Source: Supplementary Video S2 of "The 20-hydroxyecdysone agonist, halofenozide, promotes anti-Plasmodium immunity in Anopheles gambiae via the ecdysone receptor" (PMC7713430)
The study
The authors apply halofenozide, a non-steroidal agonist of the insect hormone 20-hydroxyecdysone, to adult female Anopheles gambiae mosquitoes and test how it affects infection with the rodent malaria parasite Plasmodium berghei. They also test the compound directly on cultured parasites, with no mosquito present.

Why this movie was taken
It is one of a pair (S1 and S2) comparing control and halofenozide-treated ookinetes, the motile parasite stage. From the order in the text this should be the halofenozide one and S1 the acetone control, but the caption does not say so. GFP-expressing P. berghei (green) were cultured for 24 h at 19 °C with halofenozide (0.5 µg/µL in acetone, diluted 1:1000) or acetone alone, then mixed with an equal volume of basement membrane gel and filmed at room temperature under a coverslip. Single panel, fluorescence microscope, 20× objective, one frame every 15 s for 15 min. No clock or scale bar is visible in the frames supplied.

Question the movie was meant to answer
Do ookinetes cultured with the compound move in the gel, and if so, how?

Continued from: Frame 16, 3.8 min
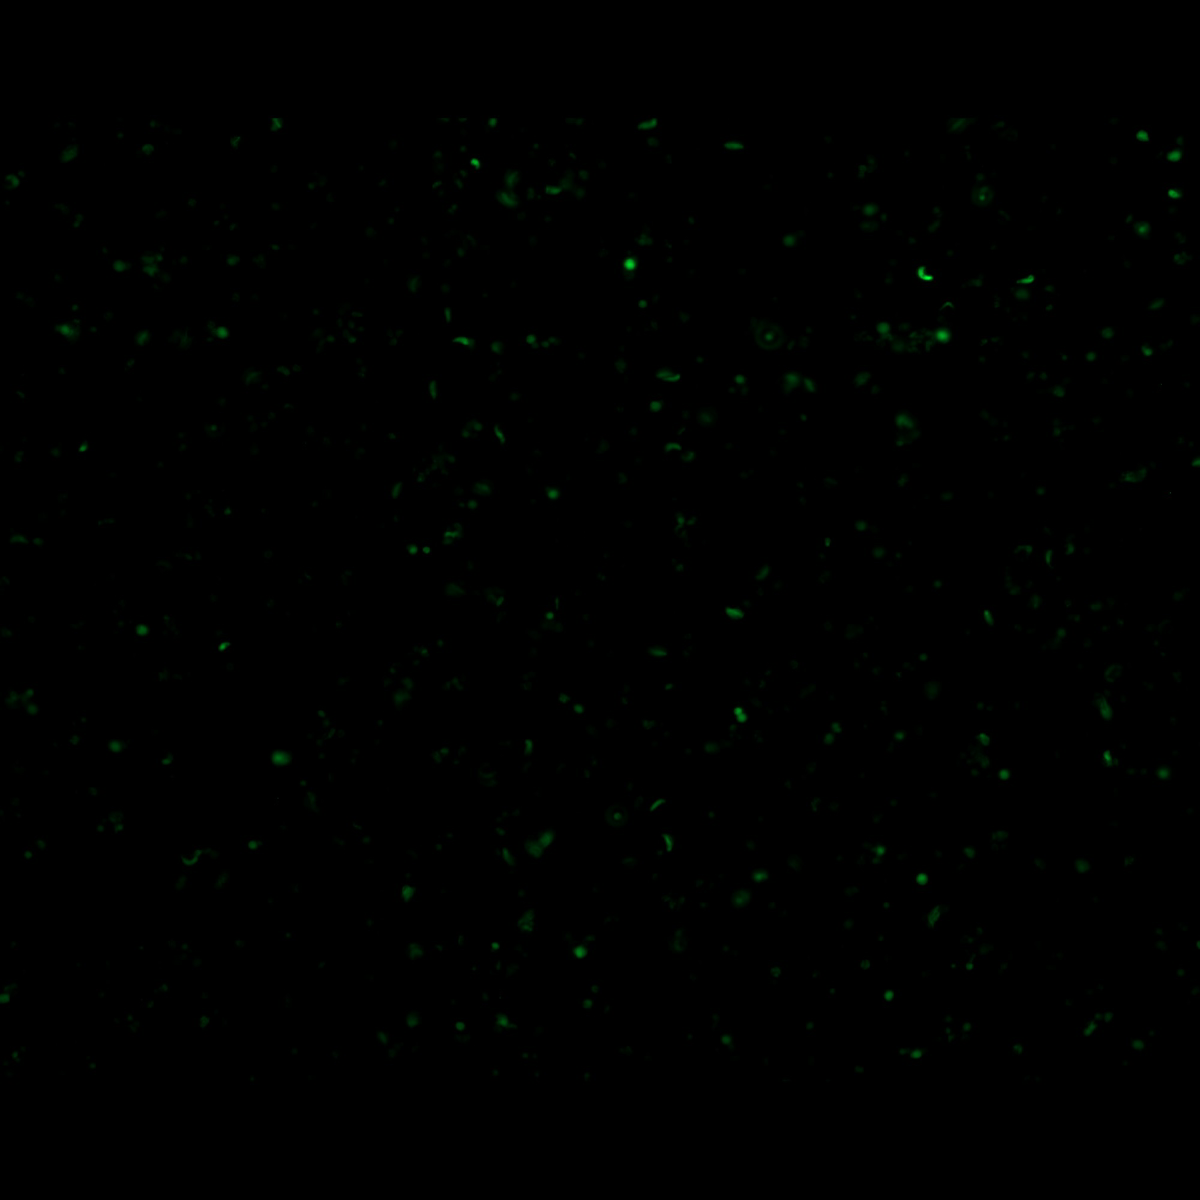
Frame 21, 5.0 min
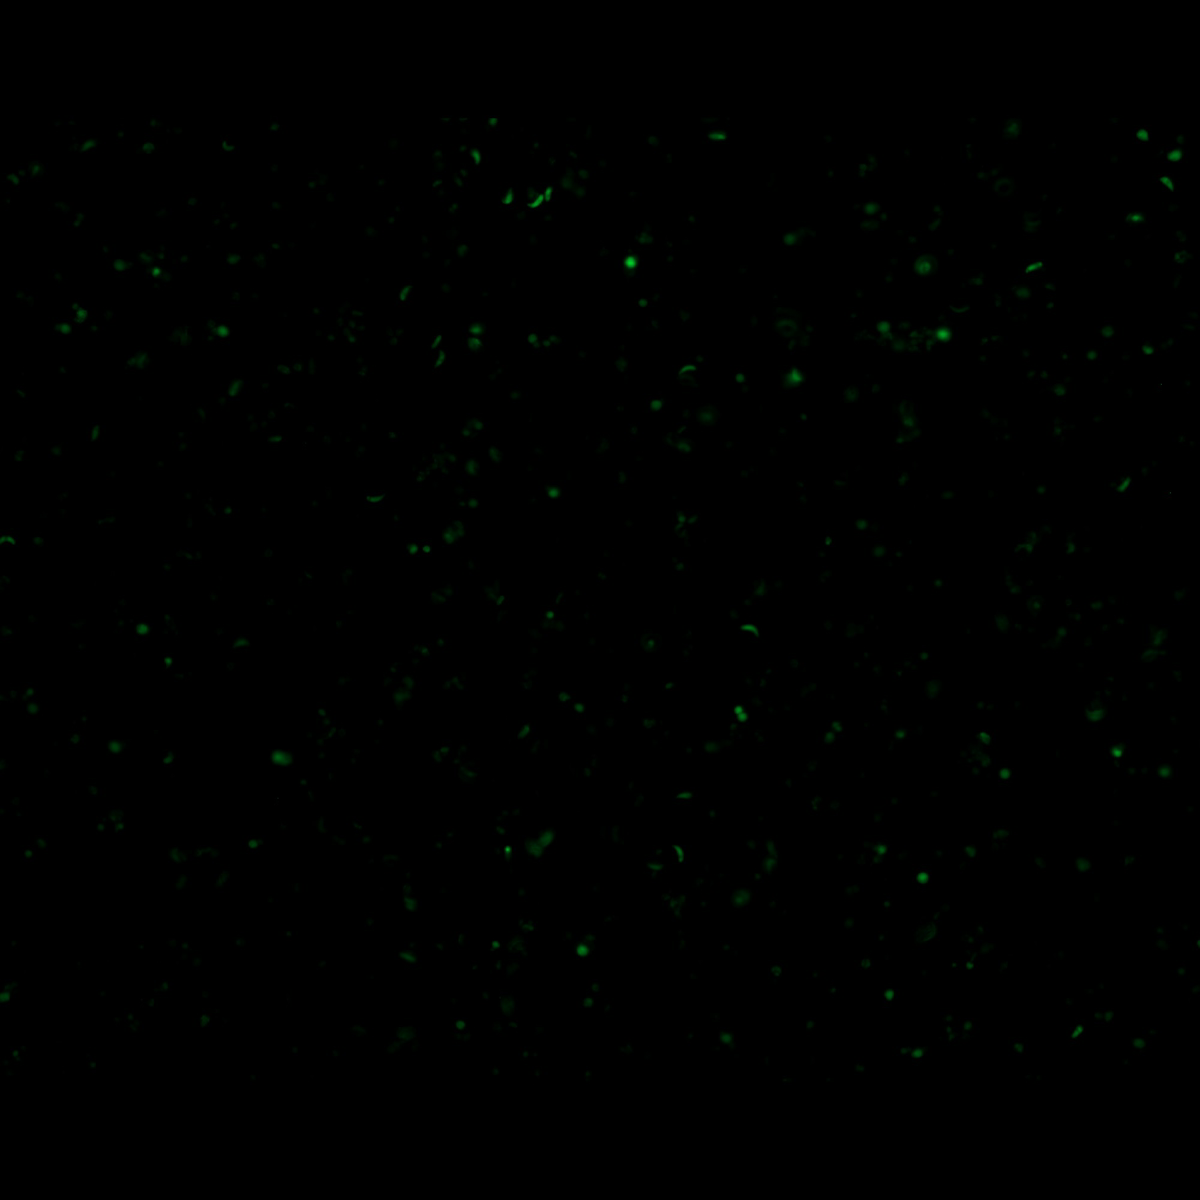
The ookinetes have kept their motors running to 5 min, and the depth travel inferred above the clump now has better support. That parasite reverses its bow, shortens to a bright spot by 4.2 min, then blurs and broadens into a round halo with almost no sideways shift. A cell turning in place should have stayed in focus, so it has probably pitched end-on and glided along the optical axis. Another crescent near the centre likewise contracts to a spot and then fades, while blurred cells near the upper edge sharpen into crescents, two of which now touch.

The isolated central crescent advances about a body length while swinging from flat to nearly upright and back to an arch. If ookinetes are 10-12 µm long, as known from other work, its in-plane speed is roughly 8-10 µm/min, within the usual gliding range.

The ringed neighbour of the separated pair has almost vanished, favouring an ookinete moving in depth. Many round cells remain fixed, so focus drift cannot explain these changes.

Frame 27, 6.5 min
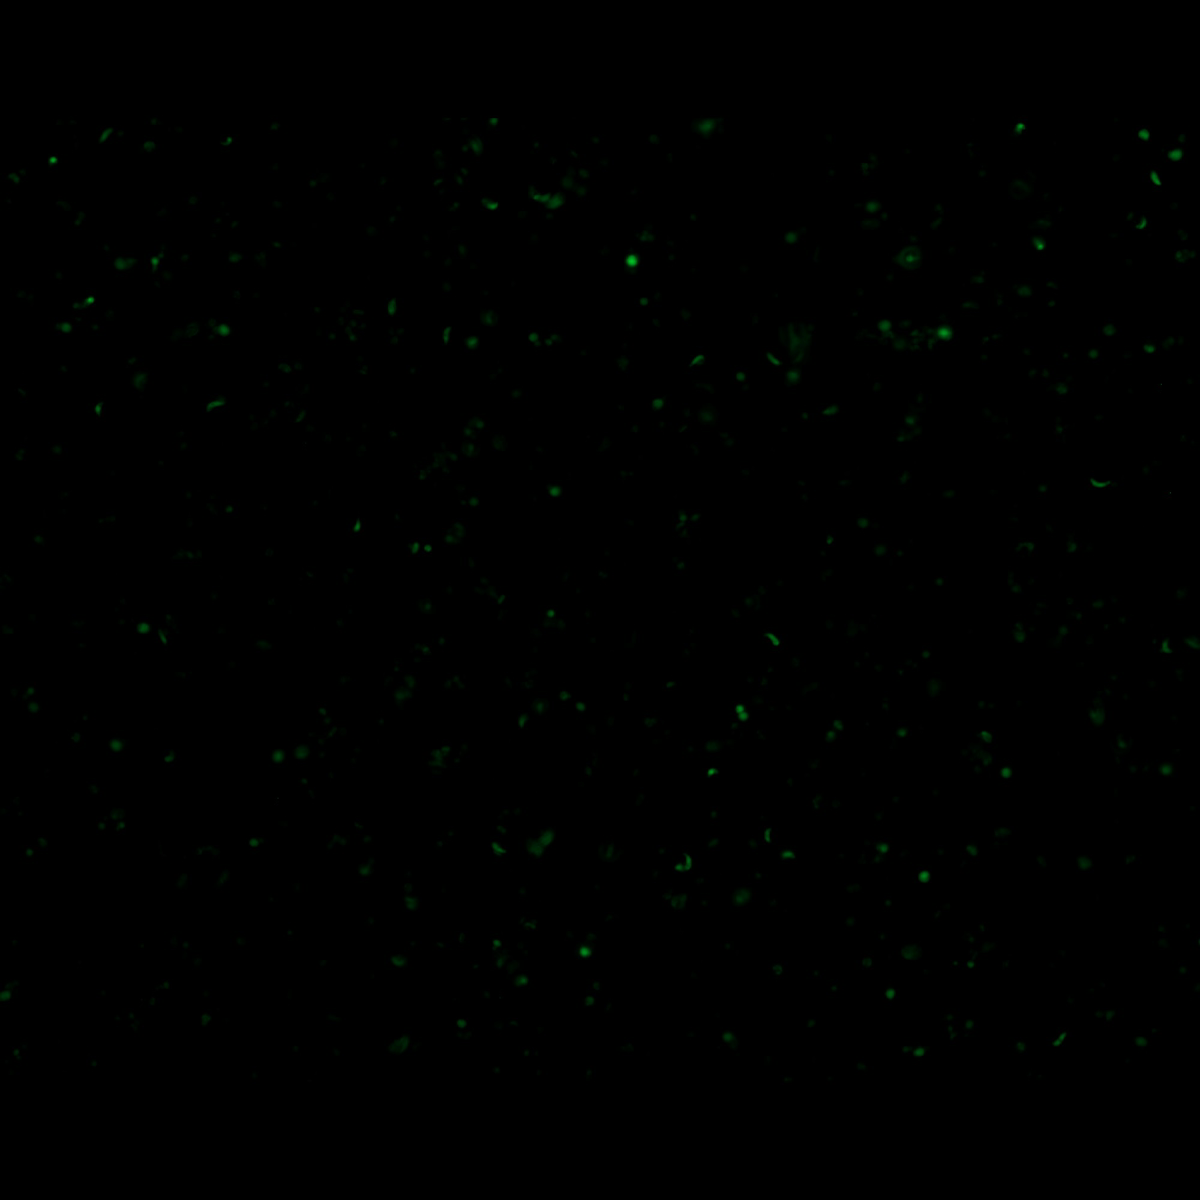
The ookinetes are still motile at 6.5 min, and the corkscrew can now be timed. The isolated central crescent goes from arch to straight kinked profile, shortens to a bright spot near 5.8 min, opens the other way and regains its oblique arch. One turn therefore takes about 75 s and carries it roughly a body length. A crescent nearer the far edge completes a similar cycle in about the same time. One body length per turn suggests that rotation and thrust come from the same motor; a cell merely tumbling would not advance so regularly.

Near the clump, an ookinete overlapping a round cell curves over it, swings aside and draws clear while the round cell stays put. Elsewhere an elongated body resolves into two round profiles. Ookinetes do not divide, so one is probably an end-on parasite gliding away.

The defocused halo above the clump shifts about a body length as its ring changes shape, so this ookinete is probably still moving, no longer only in depth.

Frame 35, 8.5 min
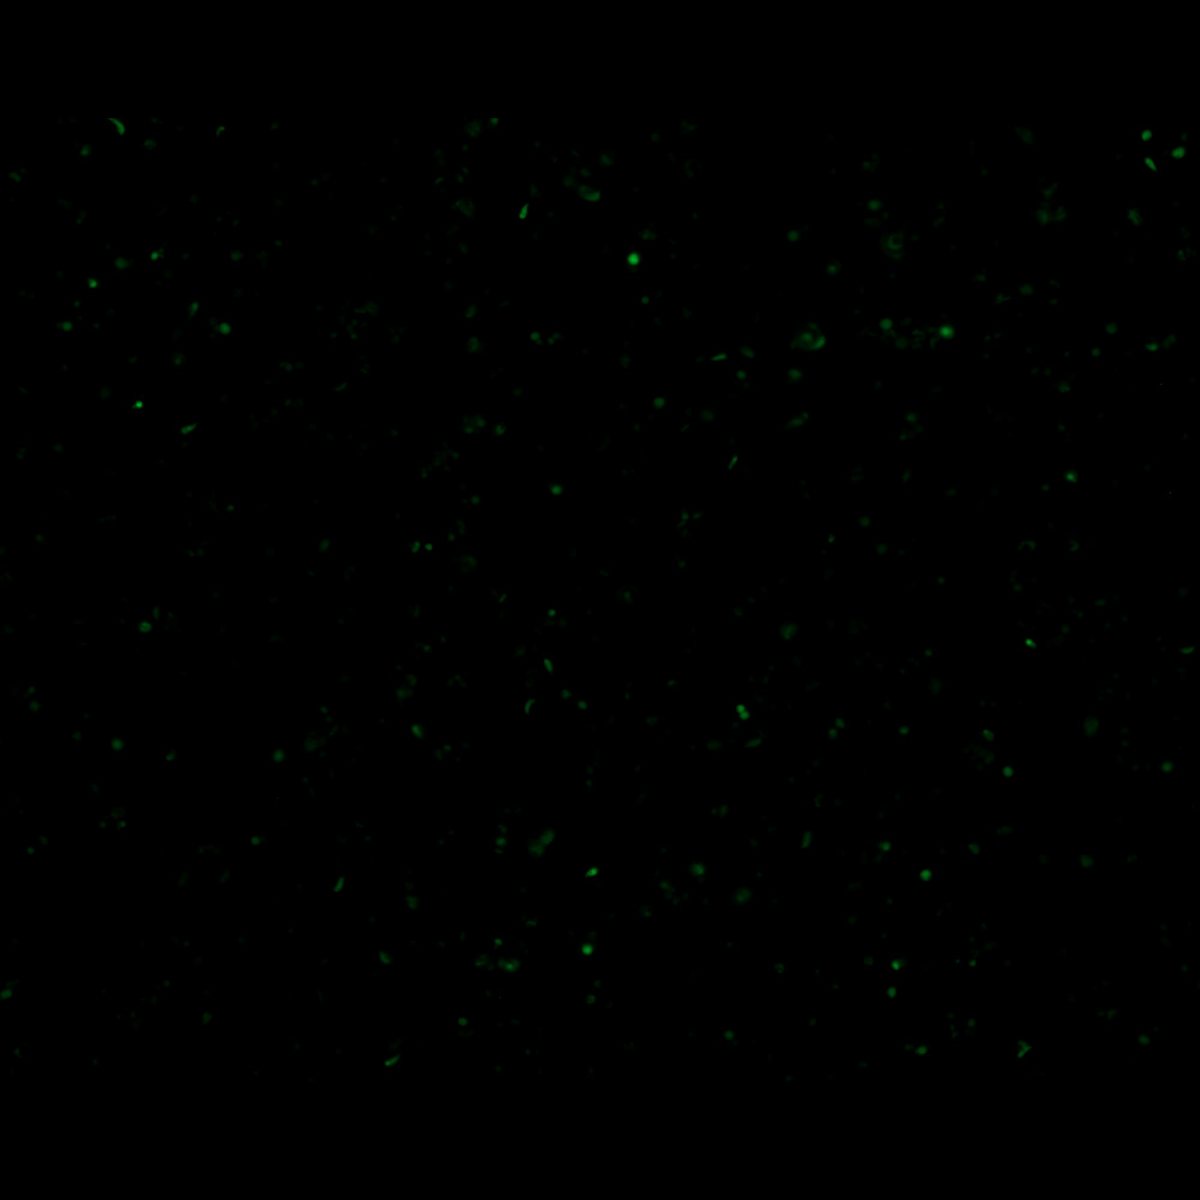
The ookinetes are still gliding at 8.5 min, and two crescents on opposing headings give the clearest sign yet that each propels itself. They close to about 40% of their initial separation, each covering one to one and a half body lengths in 2 min and changing its bow on the way, while the round cell between their tracks stays put. No single gel flow could move them in opposite directions. The approach is probably chance: nothing here shows attraction, and one dims more than its neighbours, so they may be at different depths.

The isolated central crescent shrinks to a bright spot by 6.8 min, reopens as an arch, then blurs into a faint round profile by 8.5 min, probably gliding out of the focal plane. It shifts only about a body length, so my one-body-length-per-turn figure was a projected distance, not a fixed stride. Another parasite sharpens into view nearby and alternates between spot and crescent.

The crescent nearer the far edge still advances about one and a half body lengths, but the population is slowing: a typical crescent now gains about two-thirds of the in-plane distance per minute that it did in the first 2 min. The motors still turn the cells, so each turn probably yields less advance.

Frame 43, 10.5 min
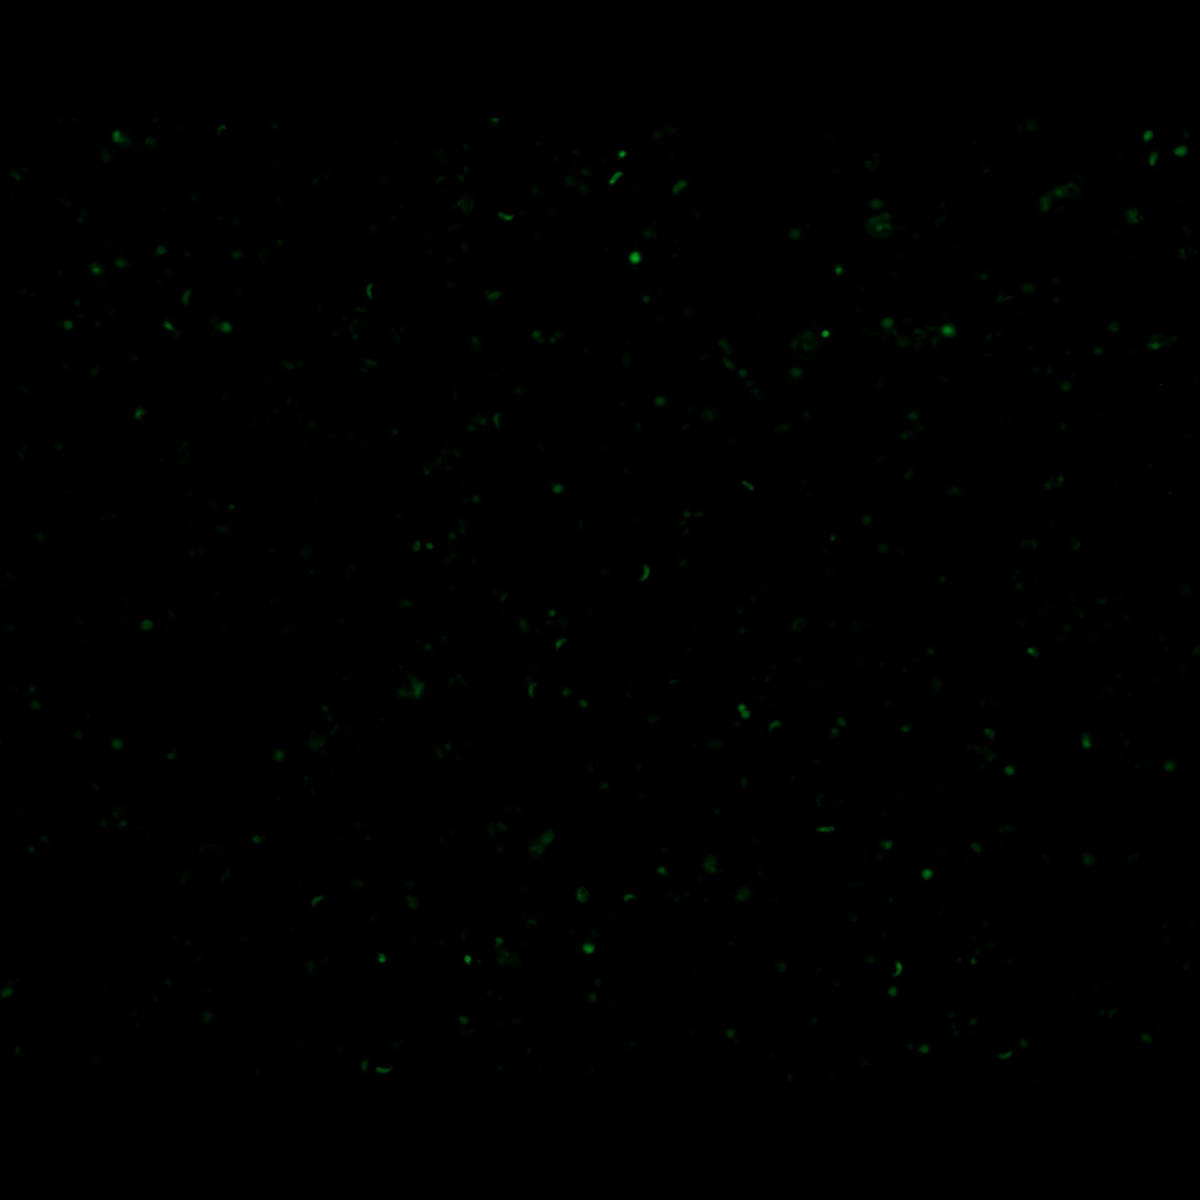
The ookinetes are still gliding at 10.5 min, but with less advance: a typical crescent now covers under half the distance per minute that it did in the first 2 min. The motor is still turning the bodies. Two nearby crescents advance in the same general direction by only about one body length in 2 min, yet keep changing their bow. Weaker thrust or less effective adhesion could do this, and so could steeper travel in depth.

Cells still enter and leave the focal plane independently. A parasite several body lengths from the isolated central crescent starts as a faint ring, sharpens to a bright spot by 9.8 min, then opens into a full arch, while the central crescent itself stays blurred. Lower in the field one parasite shortens to a spot by 9.5 min and then blurs, while a neighbour opens from a spot into an arch. A shift of focus would not affect neighbours in opposite ways.

The two crescents that had been closing on each other come into contact by about 9.8 min, overlap, then lie apart again by 10.5 min, one of them now against the fixed round cell. Contact turns or stops neither motor for long, though overlap at different depths is possible.

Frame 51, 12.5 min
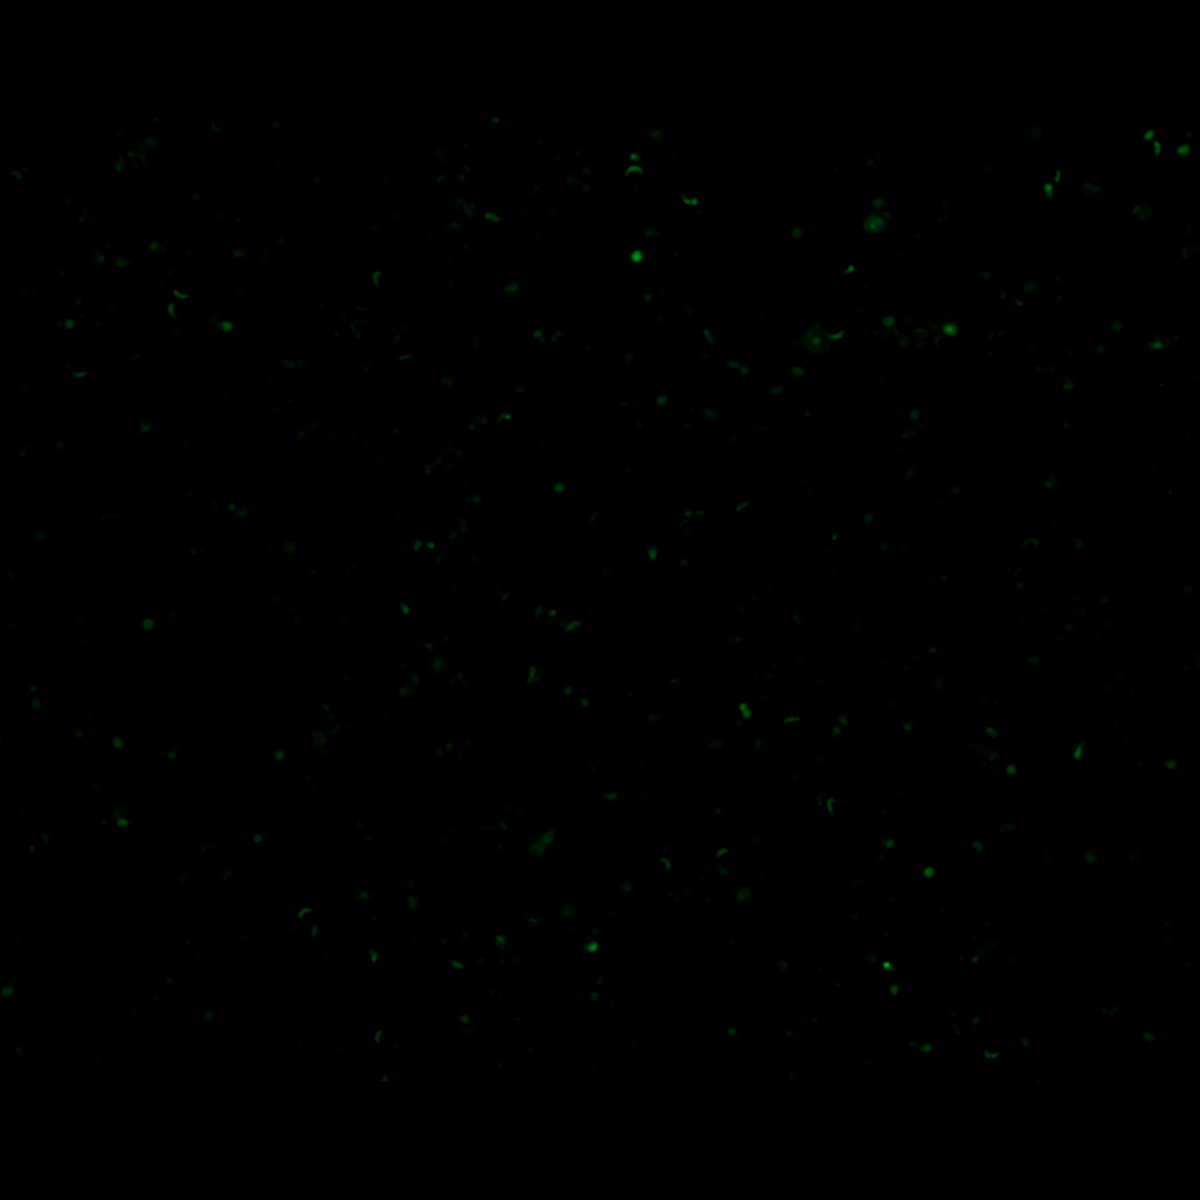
The ookinetes are still gliding at 12.5 min, and one repeats its corkscrew clearly enough to set beside the earlier 75 s estimate. It lies flat at 10.5 min, turns upright by 11.2 min, shortens to a spot, flattens again by 11.8 min and is upright once more at 12.2 min. A turn therefore takes about 60-75 s, at the short end of the 1.6 ± 0.4 min reported for ookinetes in a similar gel (PMC4286792). It gains only a little over a body length in 2 min, less per turn than the cell timed before. So rotation has kept its pace while advance has dropped, which suggests a helix that is tighter, slipping more, or tilted in depth. Across the field, crescents still make under half their opening in-plane speed.

Another draws most of a body length further from two fixed round cells. The parasite that sharpened near the centre reverses its bow, shortens to a spot, reopens, and shortens again while shifting about a body length. Nearby, a diffuse round profile sharpens by 12.2 min, so it was probably a defocused ookinete, not an arrested form. Whatever this culture contained, many motors remain active late in the recording.

